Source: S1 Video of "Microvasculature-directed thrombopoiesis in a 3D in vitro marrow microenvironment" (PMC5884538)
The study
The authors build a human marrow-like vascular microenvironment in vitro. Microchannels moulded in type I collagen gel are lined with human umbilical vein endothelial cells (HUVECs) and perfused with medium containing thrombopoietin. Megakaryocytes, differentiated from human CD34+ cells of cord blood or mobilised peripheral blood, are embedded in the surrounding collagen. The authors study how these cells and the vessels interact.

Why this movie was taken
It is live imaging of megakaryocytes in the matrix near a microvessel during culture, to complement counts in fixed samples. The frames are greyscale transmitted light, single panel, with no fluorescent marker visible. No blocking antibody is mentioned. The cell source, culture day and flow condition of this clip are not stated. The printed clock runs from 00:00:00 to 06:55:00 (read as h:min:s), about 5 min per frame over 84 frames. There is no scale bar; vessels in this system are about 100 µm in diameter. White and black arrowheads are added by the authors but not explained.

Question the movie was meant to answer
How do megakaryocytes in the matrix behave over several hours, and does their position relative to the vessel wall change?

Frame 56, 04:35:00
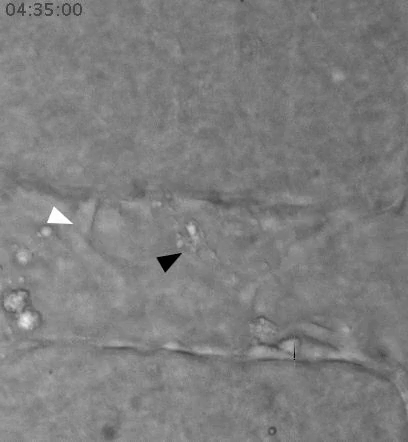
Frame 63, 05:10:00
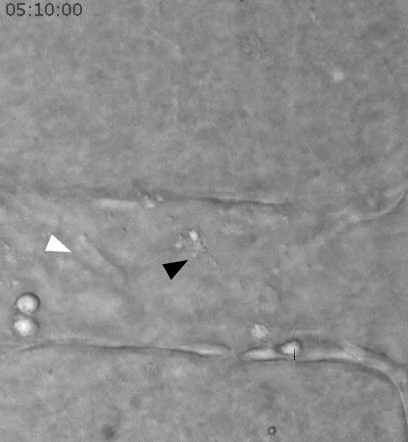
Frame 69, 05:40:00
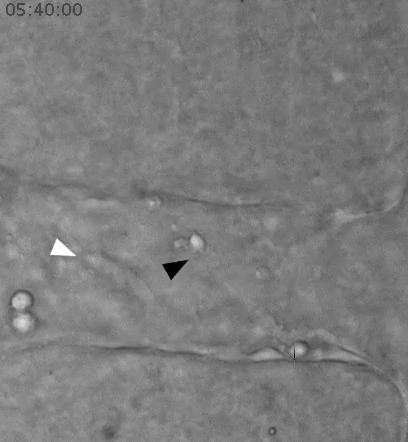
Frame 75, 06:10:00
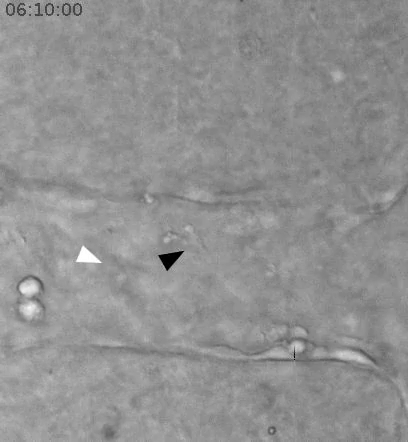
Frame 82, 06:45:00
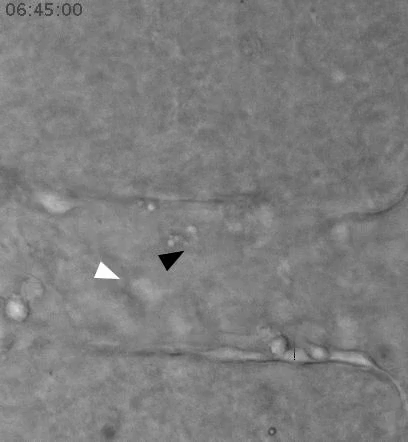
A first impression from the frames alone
A thick endothelial segment travels along the near wall and over the crossing site after the cell has gone. Seen: a pale lens sits next to the crossing cell at about 04:30-04:35, sharpens by 04:55, and then lies progressively farther along the wall, passing the crossing position between about 05:10 and 05:55. It ends as the lumen-pointing bulge at 06:20-06:55. By eye it moves roughly 50 µm in 2.4 h (about 0.3 µm/min, assumed 100 µm vessel). A small bright body on the same wall barely moves through 06:45, so field drift does not explain it. The notes treat the late bulge as a local event. Inference: a HUVEC may migrate along the wall, perhaps covering or repairing the passage site; a travelling thickening of the sheet is the alternative. A causal link to crossing is a guess.

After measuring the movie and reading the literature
A wall thickening slides past a crossing site
A thick spot on the vessel wall, probably the body of a lining cell, glides about 60 µm along the wall and over the place where a megakaryocyte squeezed through; since it did not stop there and at least one similar spot glides far from that crossing, it looks like ordinary cell movement, although its start coincides with the crossing in this single event.

Vessel linings in culture are often pictured as still walls that megakaryocytes pierce. The first reader saw a pale thickening slide along the near wall and over the place where a megakaryocyte had passed, and wondered whether a lining cell was covering the hole. This is one thickening, one crossing, one vessel, and no label says what the thickening is.

The movement is real. After aligning frames on the collagen, it draws one unbroken slanting line in a position-time plot. It moves about 3.4 px per frame, about 0.4 µm/min if the vessel is 100 µm wide, and covers about 58 µm from 04:35 to 06:55. The collagen shifts by less than a pixel, and a small body on the same wall stays put. Its leading edge reaches the crossing about 30 min, and its centre about 60 min, after the megakaryocyte's tail leaves.

The timing deserves an honest account. The thickening sat almost still, 35-50 px from the crossing, for about an hour and set off at about 04:15-04:20, while the megakaryocyte was squeezing through and 20-30 min before the tail left. That coincidence is the best evidence for a link, and could mean a push or a response.

Three things weigh against repair. It did not stop at the site but went about 30 µm further and settled as the late bulge. A second thickening on the same wall, starting about 250 px away, travels the same way at similar speed, seen in S1 and again in S3, which appears to be the same field in another focal plane. Later S3 shows two tracks in the opposite direction. A search for slanting tracks finds them on walls and in none of 12 collagen bands, although it also counts debris and blood cells. In the only other field, S2, such tracks are few and weak. The sample is too small to compare crossings with other sites.

The simplest account is endothelial crawling within the sheet. HUVEC layers are reported to move at about 0.2 µm/min (PMC5543552), about half the speed here. Gaps left by leukocytes are reported to close within minutes through thin protrusions (PMC12579809), unlike a cell body sliding by an hour later. A megakaryocyte fragment crawling on the lumen side remains possible, since the thickening first appears near debris of the other crossing cell.

None of the five main figures, nor the text passages read, reports endothelial movement. So this is a correctly seen, unreported and probably ordinary behaviour. Its use is a caution: features on the wall can shift by a cell length within hours, so megakaryocyte positions should be measured against the collagen.

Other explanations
1. Crossing-related endothelial response (covering, repair or mechanical release): about 0.10. For: onset during the passage and movement toward and over the site. Against: does not stop at the site; a lens starting far away moves the same way and as fast; leukocyte gaps are reported to close within minutes by lamellipodia (PMC12579809). n = 1.
2. A megakaryocyte or large fragment crawling on the luminal face: about 0.12. For: first seen beside black-arrowhead debris; Figs 2 and 4 show megakaryocytes on walls. Against: flat tapered shape in the wall line; lens 2 looks alike away from debris.
3. Passive travelling bulge or delamination, no cell moving: about 0.07. Against: lasting length, steady speed, nearby wall body not displaced.
4. Drift, focus or separate local bulges: about 0.01. Against: checks.

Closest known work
Nearest, opened by keyword: PMC5543552, HUVEC monolayer speed about 0.2 µm/min and 200-500 µm displacement in 40 h under shear. Same: lining cells move within a confluent sheet. Differs: flat 2D, no megakaryocytes, no crossings. What is left as new is one instance of such a lens passing a megakaryocyte crossing site in a 3D vessel, with no shown cause.
PMC12579809 (review, opened by keyword): gaps close within minutes after leukocyte passage by ventral lamellipodia or F-actin rings. Differs: subcellular, faster, leukocytes.
PMC12454053 (opened by keyword): junction lamellipodia and gap cycles in inflamed HUVECs. Differs: subcellular.
PMC6211653 (opened by keyword): megakaryocyte protrusions anchoring to sinusoid endothelium; no endothelial migration in the passages returned.
PMC6119192 (not opened; abstract opening): junction-based lamellipodia accompany endothelial rearrangement in vivo.

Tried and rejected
My first draft argued that the lens was already travelling well before the cell left. A check showed it was nearly still until about f52, so that argument is withdrawn; only a 20-30 min lead remains. Window cross-correlation gave mostly near-zero wall medians because static texture dominates, so its wall zeros are not used as evidence of rest. The first slant-stack script printed nothing; the rewritten count repeats neighbouring bands and includes megakaryocytes and debris, so it is not a cell count. A tracker for the wall body jumped to the lens and was replaced. The full-length S3 track of lens 2 jumped (r = -0.68); limited to f43-70 it gives r = -0.99. Lens 1 in S3 was not recovered reliably at f56-69. Registration of S1 to S3 was weak (0.37); same tick mark, clock and events support the same field.

